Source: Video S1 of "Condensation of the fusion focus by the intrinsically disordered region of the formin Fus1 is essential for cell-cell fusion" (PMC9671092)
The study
Fus1 is a formin, a protein that assembles linear actin filaments. Fission yeast (Schizosaccharomyces pombe) normally makes it only during mating, where it acts at the contact site between two partner cells. The authors test what the different parts of Fus1 do, using truncated, deleted and chimeric versions in mating and in non-mating cells.

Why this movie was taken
It is the full-length control for experiments in which Fus1 pieces are expressed in interphase (mitotically growing) cells, which do not make their own Fus1. Full-length Fus1 tagged with sfGFP is expressed from the nmt1 promoter; no drug treatment is mentioned. Green shows Fus1-sfGFP; only this channel is shown, in a single panel. The printed clock is hours:minutes and runs from 00:00 to 06:00 over 73 frames, about 5 min apart. Scale bar 5 µm. Any white arrowheads are the authors' marks on cells of interest.

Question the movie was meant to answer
Where does full-length Fus1 localise in growing, non-mating cells, and how do these cells grow, divide and fare over several hours?

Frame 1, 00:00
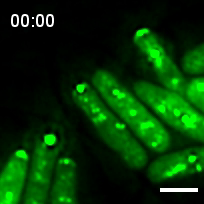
These are rod-shaped fission yeast, which normally grow at their tips and divide across the middle. In other work, three formins share out linear actin assembly: For3 builds the cables that guide myosin V cargo to growing tips, Cdc12 builds the cytokinetic ring, and Fus1, made only in mating, builds the fusion focus. That focus is a compact aster of filaments at the partner contact, where vesicles carrying wall-digesting enzymes are concentrated. Here the nmt1 promoter forces Fus1 into cells with no partner and no need for such a structure, testing where the formin goes on its own and whether growth and division tolerate it.

Fus1-sfGFP is already made in every cell in view, though unevenly, and much of it has condensed out of a diffuse cytoplasmic pool. Several cells hold it at one pole, as a cap in the uppermost cell or as a single intense, rounded focus in others, so the formin can gather at a cell end without a mating partner. Other cells instead carry several dots and irregular clusters along the cell body, with no enrichment at the visible tips. These could be actin-organising foci or inert aggregates of overproduced protein; one frame without an actin marker cannot distinguish them. The cells still look like normal rods, with no obvious septum or lysis.

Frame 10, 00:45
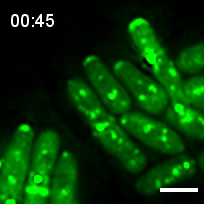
Fus1 appears to follow the cell cycle, moving between growing tips and the division site. In the lower-left group, the cell with the intense polar focus loses it after 00:30: a large focus, probably the same one, moves about 6 µm inward in 15 minutes, ending beside a transverse Fus1 bar that has brightened across the cell. The bar is probably the cytokinetic ring, whose actin filaments Fus1 could bind or help assemble. The central cell's polar focus goes faster still. It leaves between 00:25 and 00:30, just as a similar focus appears nearly 7 µm away at the mid-cell cortex; a cap briefly covers the vacated pole, and by 00:45 Fus1 forms an oblique band at mid-cell. Motor transport or release from a tether could explain the jump, if it is one focus.

Two neighbours separate into daughters by about 00:15 and 00:30, so they were probably already septated at the start; the earlier "no obvious septum" reflected a marker that does not show the wall. Their outer daughters then gain Fus1 at the old end, where fission yeast normally resume growth. The uppermost cell's cap broadens as its tip extends. Such redistribution argues against purely static aggregates, although many internal clusters persist.

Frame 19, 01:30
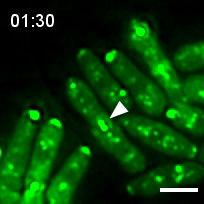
Fus1 continues to alternate between the sites of cell-cycle-regulated actin assembly. In the uppermost cell, the tip cap breaks up as a ring-like band appears at mid-cell by 01:00. The band thickens, then is compact by 01:30, as expected if Fus1 rides a constricting cytokinetic ring. The tip stops advancing, but a large cluster travels to just beneath it, so not all Fus1 follows the ring.

The reverse occurs in the middle cell of the lower-left group: its transverse bar collapses by about 01:10, then a polar crescent builds, consistent with growth resuming after ring closure. The right-hand cell of that group swings outward at 01:30, probably as it snaps free of a sister.

The two upper daughters lengthen by roughly 1–2 µm behind Fus1-marked tips. In one, a bright cluster reaches the cap within about 10 minutes and becomes a compact focus, probably through actin-based transport or capture. Growth therefore tolerates focused Fus1, at least so far.

The arrowheaded cell is probably dividing too. Its mid-cell Fus1 forms a bar about 2.6 µm long across the cell at 01:00, then collapses by 01:20 into a clump stretched along the cell axis instead. Ring closure fits, but the clump does not disperse and may straddle the division plane.

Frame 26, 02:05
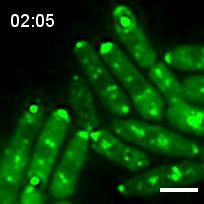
The arrowheaded cell completes its division, but one of its daughters appears to lyse as they separate. Between 01:35 and 01:40 the cell bends sharply at its Fus1 clump. Its upper half then narrows, shortens, turns granular and by 02:05 has lost roughly 40% of its diffuse Fus1-sfGFP, while neighbours stay bright, so leakage of cytoplasm fits better than bleaching. The sister keeps its signal, implying that a septum already sealed it off, and inherits most of the clump at its new end. Turgor probably burst a weak wall during septum cleavage. In mating, motors on Fus1-built actin deliver wall-digesting glucanases, and deregulated fusion attempts can lyse cells (PMC5409535), so misplaced Fus1 actin may have focused such enzymes here. Mechanical stress or chance remain possible: the Fus1-capped tip of the right lower-left cell abuts the bend.

Other divisions succeed. In the uppermost cell the mid-cell Fus1 disperses, the daughters part by 02:00, and a cap re-forms at the old end around the persistent cluster. The middle lower-left cell also separates. Both upper daughters now carry Fus1 at their new ends too, possibly a step toward bipolar growth.

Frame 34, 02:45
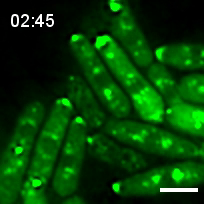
The surviving half of the arrowheaded cell now fails too. Its diffuse Fus1-sfGFP fades progressively from about 02:15 to roughly half by 02:45, leaving a granular ghost with one small dot at the new end, where the clump sat. The septum probably sealed it only temporarily. The narrow sister, by contrast, stops fading at about 02:15 and then slowly brightens, so its membrane may have resealed. Leakage from both sisters makes chance less likely and favours a defective division wall, perhaps from misplaced Fus1-built actin, though this remains one lineage and no viability marker is shown.

Neighbouring tips still grow behind Fus1: the middle and right lower-left cells advance about 1.5–2 µm with caps. In the left cell, however, the large polar focus detaches and travels about 6 µm inward, about 4 µm of it between 02:20 and 02:25, then stalls. This fast step suggests transport or release from a tether; mitotic entry is possible, but no clear ring has formed.

The upper daughters' new-end foci also fail to persist, one moving inward over some 20 minutes, which weakens my suggestion of bipolar growth.

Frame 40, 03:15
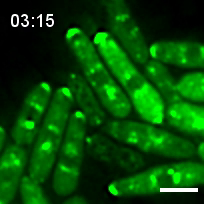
The left lower-left cell was finishing division, which my last note missed: by 03:00 a cleft separates two daughters just behind the large focus, so the septum was probably already present when the focus stalled there. The upper daughter then builds a Fus1 cap at its old end, as expected when tip growth resumes after division.

Both large new-end foci now leave their poles in fast steps. This daughter's moves about 3 µm inward between 03:05 and 03:10; the neighbouring middle cell's covers about 4.5 µm between 03:00 and 03:10, stopping near mid-cell. Repeated bursts suggest motor transport or release from a cortical tether, while old-end caps stay put, perhaps because polarity factors retain them.

In the middle and right cells, transverse bars coexist with persistent caps, the right one well off-centre. Some bars may therefore be internal actin or membrane-associated structures, not rings. Other capped tips still advance roughly 0.5–1 µm. Of the two leaking sisters, the lower stays a dim ghost, while the narrow one keeps regaining diffuse signal.

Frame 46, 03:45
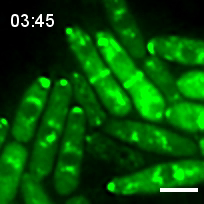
The two upper daughters enter division and move Fus1 from tip to middle almost together. Both keep old-end caps until 03:35; by 03:40 the caps shrink as Fus1 gathers at mid-cell, and by 03:45 each has a band about 3 µm long spanning the cell, with smaller foci left near the tip. The darker mid-cell zone, probably the Fus1-excluding nucleus, disappears as the bands sharpen, fitting nuclear division. Tip growth has stopped. Their diffuse Fus1 has also risen by roughly half or more over the past hour, as the nmt1 promoter keeps supplying it unevenly between cells. Roughly 3 hours since separating, these cells can still cycle despite abundant Fus1, though ring closure is not yet visible.

The bars in the right lower-left cell instead flank a dark, nucleus-like zone, and the left daughter has an arc over one, while their growing tips keep caps. This strengthens my doubt that they are rings; perinuclear clusters are likelier.

The left daughter's large focus reaches its new end by 03:25, then vanishes there; the old-end cap enlarges by 03:35. Probably the focus crossed the cell and merged with the cap, perhaps by actin-based transport, though the crossing itself is not seen.

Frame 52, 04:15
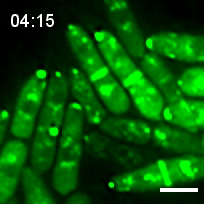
Fus1 joins a new division structure from pre-existing clusters in the bottom-right cell. Its irregular masses around the dark, nucleus-like zone shift toward mid-cell by 03:55, a thin line links them at 04:00, and a straight band spans the cell by 04:10. This is probably ring assembly, with Fus1 recruited by cortical actin or helping build it; a small tip focus persists.

The cell beneath the two upper daughters splits between 04:00 and 04:05. It showed no clean band here, so its septum was probably already made. Both daughters keep their cytoplasmic signal and have Fus1 at or near their new ends, so Fus1 there is not sufficient for lysis.

The upper daughters' bands thicken and shorten only slightly in 30 minutes, so closure is unproven. The middle lower-left cell condenses its mid-cell cluster into one round focus against the side cortex, while its tip focus shrinks.

The narrow sister has probably resealed and resumed making Fus1: its diffuse signal has climbed for two hours back to about its pre-leak level, and foci brighten at both its ends. The other leaking sister stays dim throughout, so a focus change does not explain this, though glow from bright neighbours may add a little.

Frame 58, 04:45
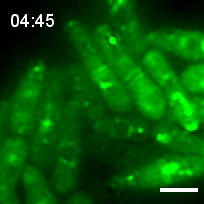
The upper daughters finish the divisions I left unproven. In the right one, the thick Fus1 band becomes a clump by 04:25–04:30, then resolves by 04:40 into two thin parallel lines with a dark gap. These are probably the new daughter membranes on either side of the septum, with Fus1 left on each. The left one's band disperses into clumps on both sides of the division plane, while Fus1 brightens at its old end, as expected when actin assembly returns to the tips. Both keep their cytoplasmic signal through 04:40, so neither shows lysis. The left one held about half again as much diffuse Fus1 as the first arrowheaded cell did before it leaked, so total Fus1 level alone does not predict lysis.

The bottom-right cell's straight band breaks into irregular masses by 04:35–04:40, about 25–30 minutes after forming. Ring closure fits, but the clumps could also mean a disorganised ring; no septum is visible yet. In a cell at the right edge, a straight Fus1 line about 3 µm long ends on a bright focus and does not close, perhaps a cable-like bundle or a stalled ring.

The narrow sister holds most of its signal and its end foci to 04:40, supporting survival. The field-wide blur at 04:45 is a focus shift, not Fus1 loss or death.

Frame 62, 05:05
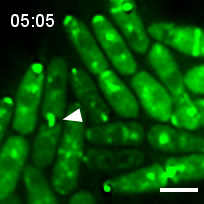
Several cells are now at successive stages of division, and Fus1 changes place with each stage. The upper daughters' divisions end in clean separation, the right by 04:50 and the left by about 05:00. Their outer daughters carry old-end caps, and all four keep their cytoplasm.

The arrowheaded cell, the middle lower-left one, separates differently. Fus1 stays in one compact clump rather than dispersing, and between 05:00 and 05:05 the halves hinge and shift apart around it, moving the far tip by roughly 1 µm. Turgor probably drives this snap as the septum splits. The earlier lysing pair also bent at a clump, but both halves here still hold their signal.

The right lower-left cell loses its cap and paired bars by 05:00; scattered dots then gather near mid-cell, probably early ring assembly. The cell at the upper right trades its cap for a straight band. The bottom-right cell now has a cleft at its Fus1 mass, supporting ring closure.

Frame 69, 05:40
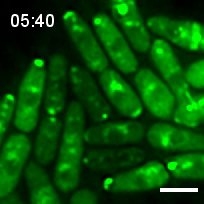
The arrowheaded cell completes the division my last note left open, but its upper daughter probably begins to lyse as the halves part. The single Fus1 clump, stretched along the cell axis across the division plane, persists until 05:30, then splits by 05:35 into two smaller foci, one at each new end. Over the same ten minutes the upper daughter narrows and its cytoplasm turns coarse and granular, just as the first lysing daughter's did; its diffuse signal has fallen only slightly by 05:40. The lower daughter stays smooth. A second failure at a persistent clump strengthens the link to faulty septum cleavage, though Fus1 need not be its cause.

In the upper-right cell, the straight band thickens from 05:30 and bulges at its middle by 05:40, perhaps as Fus1 follows ring closure inward. The right lower-left cell assembles a thin transverse line at 05:10–05:20, but this breaks into scattered clusters by 05:40 with no visible separation, so its division is unresolved.

Tips are being resupplied after division. The left inner upper daughter gains an old-end cap by 05:30. In the right outer daughter, the original cap fades, then an internal focus reaches the tip between 05:30 and 05:35, supporting transport or cortical capture. The bottom-right daughters part intact; one inherits the large division-site focus, so a retained clump does not always cause lysis.

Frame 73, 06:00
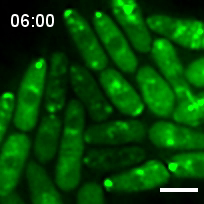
The arrowheaded cell's upper daughter goes on losing cytoplasm. It stays narrow and granular, and its diffuse Fus1 drops by nearly a fifth between 05:40 and 06:00 while its smooth sister barely changes, so leakage after a faulty separation is likely. The narrow sister from the first failed division has meanwhile faded to about half its peak, more than its neighbours have; dilution by swelling or renewed leakage could explain this, so its recovery is uncertain.

Fus1 leaves another division site as the upper-right cell probably completes ring closure. Its thick band breaks up between 05:50 and 06:00 into clusters on both sides of the division plane; the daughters have not visibly parted.

The right lower-left cell regains a thin transverse bar by 05:50, but the bar lies off-centre beside a dark, nucleus-like zone, and the left daughter has a similar one. Both are better explained by perinuclear actin or membrane than by rings, so the right cell's division stays unresolved.

Elsewhere Fus1 condenses. An irregular cap on the bottom cell rounds into one tip focus by 05:45, and a perinuclear bar in its upper-right neighbour shrinks to a cortical focus. Filament crosslinking or motor-driven clustering could do this. The right outer upper daughter's focus shifts a further 0.5–1 µm to the extreme tip.

Over six hours, Fus1 shifts between tips, interior and division sites, and most cells tolerate it.

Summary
Fus1 normally builds the actin aster for cell fusion. Made without a partner, it gathers at sites where other formins usually organise actin and changes place with the cell cycle. Full-length Fus1-sfGFP forms tip caps, rounded polar foci and internal clusters from 00:00. Caps mostly sit on old ends that are growing. As division begins, Fus1 shifts to mid-cell, most clearly in the two upper daughters, whose caps shrink by 03:40 and whose bands span the cells at 03:45. It disperses at separation (about 04:50–05:00) and can return to old ends. Actin tracks and rings probably direct this cycle, but no actin marker is shown.

Most cells grow and divide. The two arrowheaded cells do not divide cleanly. The first bends at its Fus1 clump between 01:35 and 01:40; its upper daughter leaks by 02:05, its lower one by 02:45. The lower stays a ghost, whereas the upper regains its diffuse signal by 04:15 before fading again. The second hinges at 05:05, and its upper daughter narrows and turns granular from 05:30 to 05:40, then dims to 06:00 while its sister stays smooth.

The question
The movie answers localisation clearly and cell fate partly. Full-length Fus1 occupies a diffuse cytoplasmic pool, internal clusters, one or both tips, and division sites; it is not a single stable focus in every cell. Frames 00:00 and 02:05 show caps and foci, and 03:45 shows division bands alongside tip caps. Most cells elongate at tips and complete division, as the separated upper daughters at 06:00 show. Some leak or probably die around separation (02:05–02:45, probably again from 05:35). The left upper cell divided intact with more diffuse Fus1 than the leaking cells, so level alone does not explain the failures. The field holds few lineages, has no Fus1-free control and carries no wall, actin or viability marker. It therefore cannot show that Fus1 causes the lysis or slows growth.

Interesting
1. In both arrowheaded cells a persistent Fus1 clump, stretched along the cell axis across the division plane, precedes bending and leakage. Misplaced actin may direct wall digestion or deposition to the septum; in mating, motors on Fus1-built actin deliver glucanases (PMC5409535). I am confident of the first leak, fairly sure of the second, and unsure of cause, since the bottom-right cell kept a clump and divided intact. Test with propidium iodide, a septal wall stain, sorbitol rescue and an actin-assembly-dead Fus1. The narrow sister's two-hour recovery suggests resealing and new synthesis, with moderate confidence; its later fading leaves survival open.

2. Rounded foci leave poles and move about 3–7 µm inward, much of it within 5–10 minutes, while old-end caps usually stay. Foci may be cohesive assemblies carried by myosin or released from the cortex. The displacement is clear; the mechanism is not. Test with faster imaging, latrunculin A, *myo52* deletion and photobleaching.

3. Transverse bars beside dark, nucleus-like zones persist without division (03:45, 06:00). They may be perinuclear actin or membrane-associated Fus1 rather than rings. Confidence is moderate. Test with nuclear-envelope, actin and myosin-ring markers.

